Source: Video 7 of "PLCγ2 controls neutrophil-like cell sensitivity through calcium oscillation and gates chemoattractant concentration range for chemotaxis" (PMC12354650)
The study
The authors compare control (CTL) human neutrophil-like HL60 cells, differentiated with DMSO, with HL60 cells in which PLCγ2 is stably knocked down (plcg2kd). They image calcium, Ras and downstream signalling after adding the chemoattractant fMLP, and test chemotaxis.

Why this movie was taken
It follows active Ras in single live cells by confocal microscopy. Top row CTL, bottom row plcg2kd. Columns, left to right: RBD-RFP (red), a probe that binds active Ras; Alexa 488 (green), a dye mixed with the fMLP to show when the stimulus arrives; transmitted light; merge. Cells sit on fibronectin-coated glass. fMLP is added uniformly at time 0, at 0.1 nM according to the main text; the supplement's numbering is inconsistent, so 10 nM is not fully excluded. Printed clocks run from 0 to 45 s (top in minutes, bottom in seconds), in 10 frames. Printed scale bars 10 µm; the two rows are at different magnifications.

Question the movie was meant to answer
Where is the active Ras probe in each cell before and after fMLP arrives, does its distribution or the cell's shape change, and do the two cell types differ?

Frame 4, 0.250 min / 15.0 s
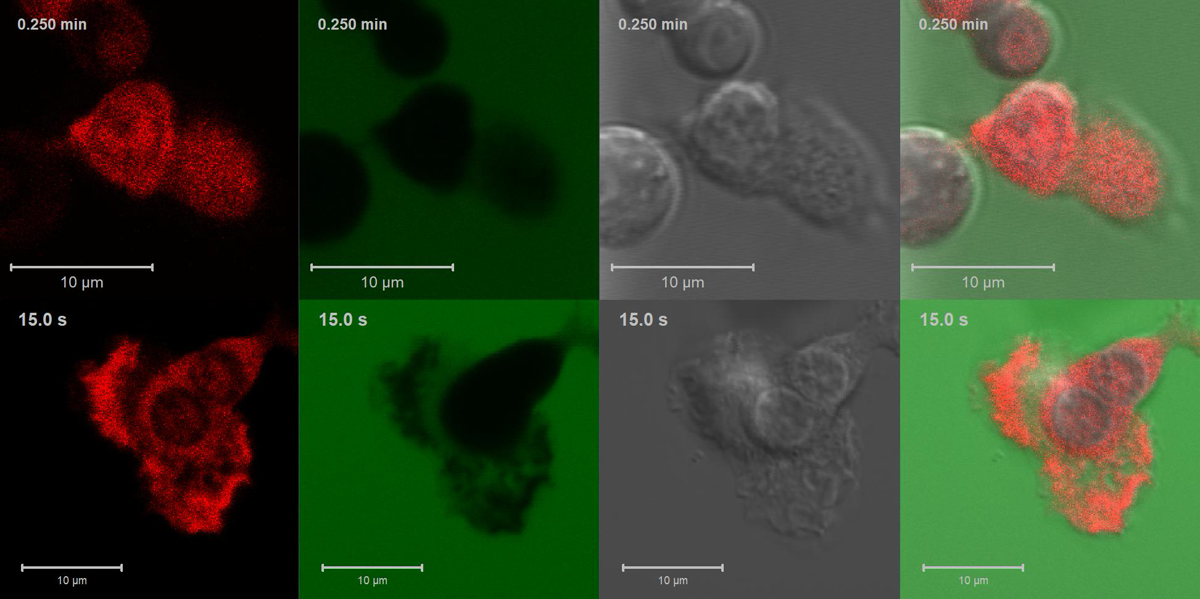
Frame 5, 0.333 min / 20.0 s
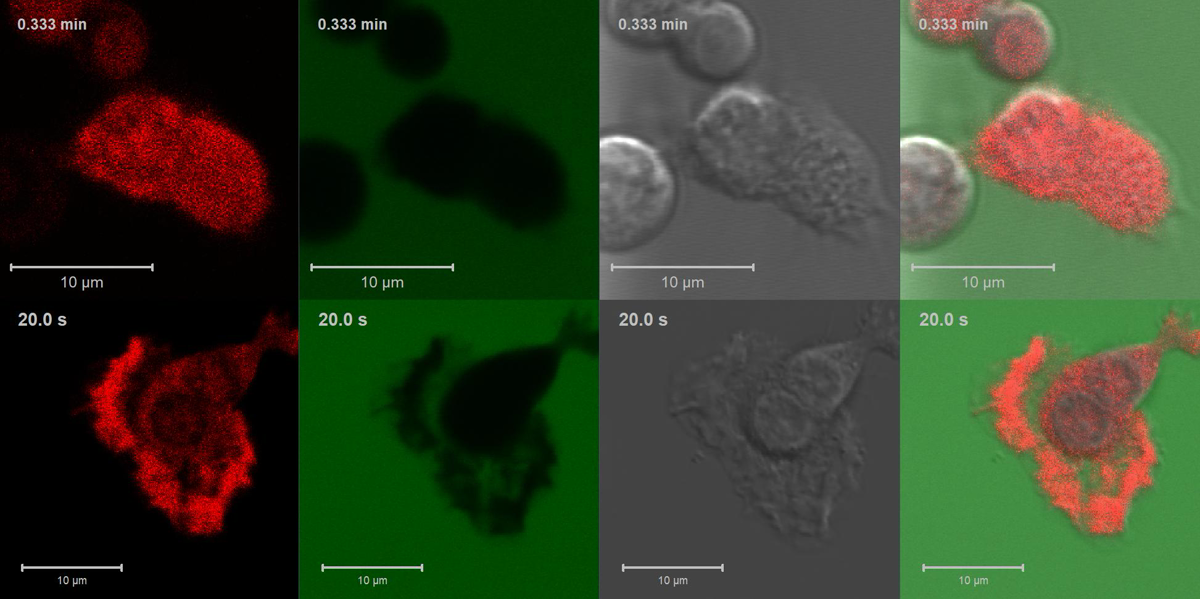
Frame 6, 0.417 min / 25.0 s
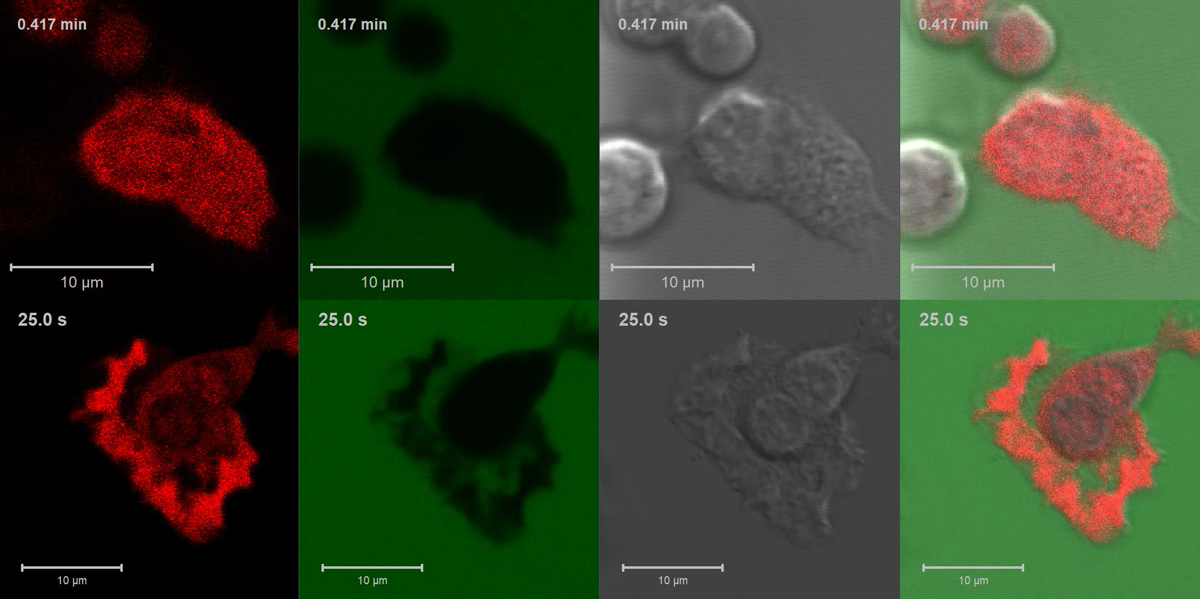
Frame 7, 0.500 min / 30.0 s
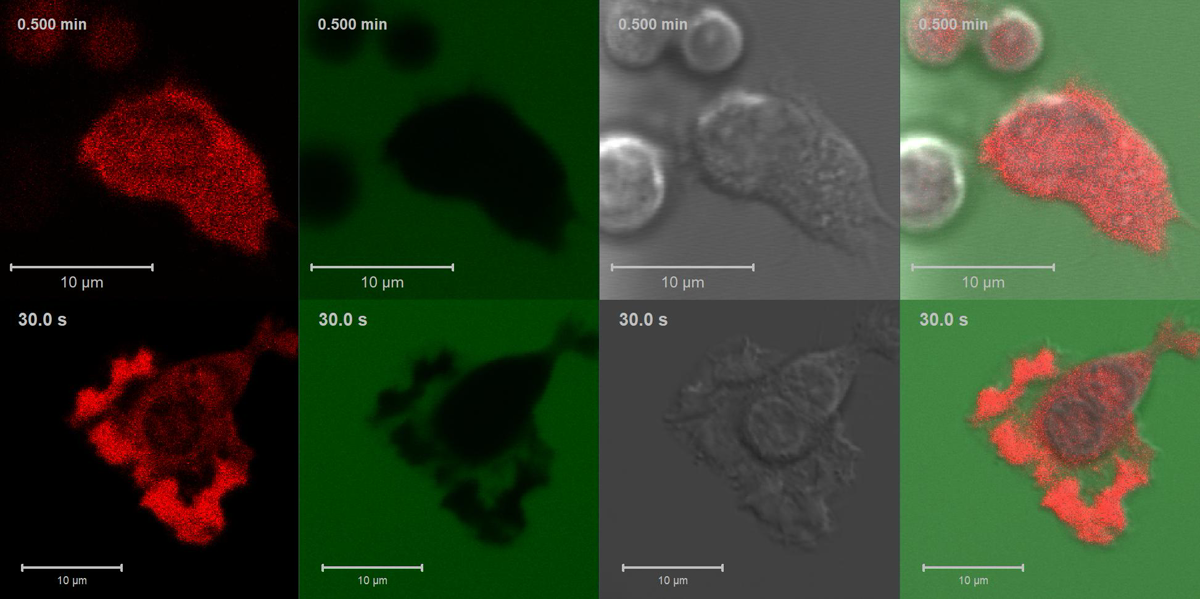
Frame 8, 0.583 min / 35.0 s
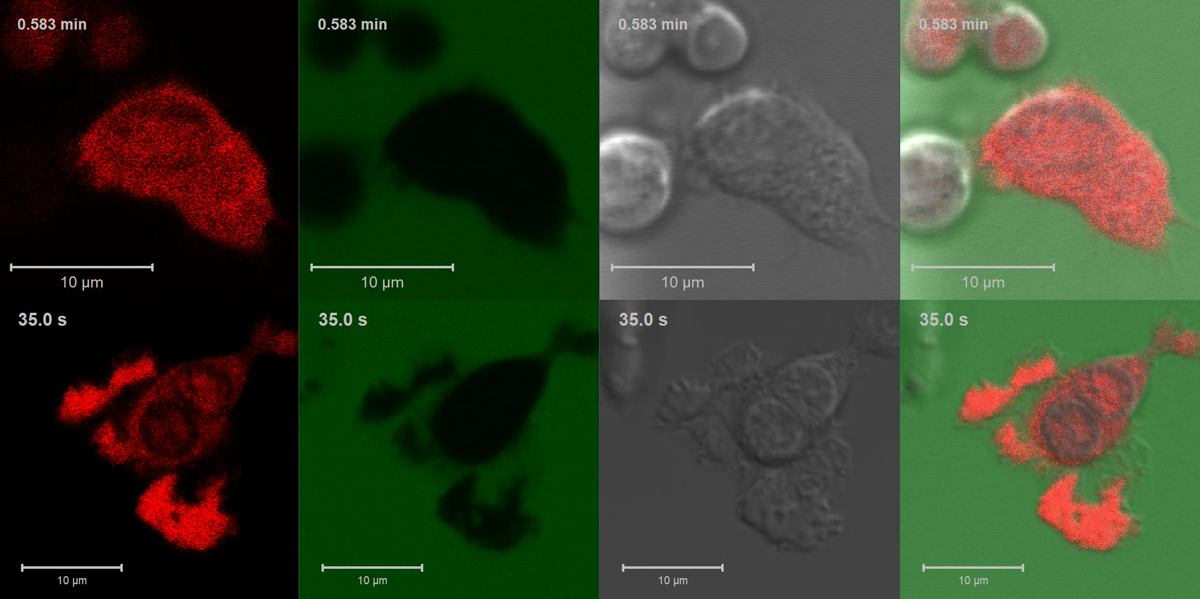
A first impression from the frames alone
Ras probe moves to ruffles and stays there in the knockdown cell, while the control cell shows no convincing rim. Seen: from 15 s the plcg2kd cell concentrates RBD-RFP in its margin while perinuclear cytoplasm dims, and bright patches remain at 45 s. The CTL probe fills the cytosol throughout. Known: PLCγ2 products can feed calcium-sensitive Ras GAPs as well as Ras activators. Inference: loss of PLCγ2 may remove a brake, lowering the Ras threshold and delaying adaptation. An unrelated polarity difference between two single cells could give the same picture, since the plcg2kd cell was already more spread at time 0.

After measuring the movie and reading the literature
Knockdown cell gathers Ras probe in its ruffles
In one cell depleted of PLCγ2, a probe for active Ras gathers in the ruffling edges for 30 seconds after a very weak dose of attractant, while one control cell barely changes; the source paper already reports this.

What could not be tested comes first: there is no vehicle movie, rescue, inert probe or cell matched for starting shape, so this movie cannot say why the two cells differ.

What is seen is solid but small in number: 1 of 1 knockdown cell gathers the active-Ras probe in its ruffles, and 0 of 1 control cell does. Extracellular dye shows how much of each optical section is cell. The knockdown soma excludes dye almost fully yet is dim; the ruffles admit some dye yet are bright. Corrected this way, they hold 2.3-2.8 times the probe of the brightest soma cytosol from 15 to 45 s. The control cell's rim ratio stays at 0.90-1.09, while the same rule gives 1.9-2.2 in the knockdown at 15-35 s. Total signal is steady from 15 to 30 s, so bleaching is not the cause.

Several measurements go the other way. By the rim rule the knockdown falls to 1.05 at 45 s, because the signal has moved into broad patches. Focus jumps at 5-10 s and 40 s, so onset and early cytosol loss cannot be timed. The knockdown cell was already ruffling before dye arrived. Most important, in the 10 nM movie the control rim reaches 2.37 against 1.56 in the knockdown, though knockdown patches persist. A weak control rim is therefore specific to this low-dose cell, not general.

The proposed cause, a lost brake on Ras, is plausible at population level: the paper's pull-down shows no 0.1 nM response in controls and a modest one in knockdown cells, which start higher, with wide error bars. PIP3 and F-actin figures agree in direction. But the specific calcium-CAPRI route is weak at this dose: the paper reports no detectable CAPRI translocation and no synchronised calcium response, and Fig. 2D's groups overlap. Weaker basal or leading-edge braking would fit; that is my inference. A polarity difference present from the start remains a live rival.

None of it is new. The text describes this contrast for Video S7, Fig. 3C shows these same cells with arrows on the patches, Fig. 3D plots four cells per group, and the CAPRI brake is the paper's central mechanism. The group's 2022 review reports low-dose sensitivity, fast spreading and high basal Ras in CAPRI-knockdown cells. One side note: Fig. 3C labels the movie's 10 s and 45 s frames as 5 s and 40 s. Real, and already reported.

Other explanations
1. Pre-existing spreading or polarity difference between two single cells. For: kd cell already ruffling at 0 s; CTL cell rims more than kd at 10 nM, so rim size varies between cells and doses. Against: population pull-down. As sufficient cause of this movie's contrast 0.4; it can also be a consequence of raised basal Ras.
2. Thickness or organelle-free lamella. Against: dye-corrected excess 2.3-2.8. Organelle exclusion could supply part; no inert probe. As whole cause 0.1.
3. Focus. Explains 5-10 s and 40 s and part of early soma dimming, not the steady 20-35 s pattern. 0.05 as whole cause.
4. Handling or flow rather than fMLP. Untestable without a vehicle movie. 0.1.
5. Dose really 10 nM. Supplement numbering is shifted by one, but text and Fig. 3C say 0.1 nM. 0.05.

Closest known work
PMC12354650 (source, opened): same cells, same statement, same mechanism. Nothing in the finding is left as new.
PMC9630474 (opened in passages), review by the same group: CAPRI-knockdown cells have raised basal Ras, spread faster, protrude actively and are more sensitive to low doses; in Dictyostelium, whole-periphery Ras activation is followed by reactivation at actin-dependent protrusions. Differs in gene (CAPRI/C2GAP1, not PLCγ2). It says capri-kd Ras responses at 0.1 and 10 nM are transient, unlike the lasting patches here, though 45 s is too short to compare.
PMC13163001 (opened in passages): later RasGAP adaptation work, Dictyostelium-centred, citing the source.
Source reference 20 (earlier PLCγ2 paper) and the 2021 PNAS CAPRI paper were not found by search and not read.

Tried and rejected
Saturation and repeated frames (rejected). Thickness as whole cause (rejected). Focus (accepted for frames 2, 3 and 9). Red-threshold edge blurs the rim, replaced by a dye-defined edge. A check's Video 6 ratios used the red edge; replaced by the same-rule test in a check, which confirmed that the CTL rim there exceeds the kd rim. A check's CTL masks at 40-45 s, enlarged and probably merged with a neighbour, were re-measured in a check. Fixed perinuclear mask confounded by movement.

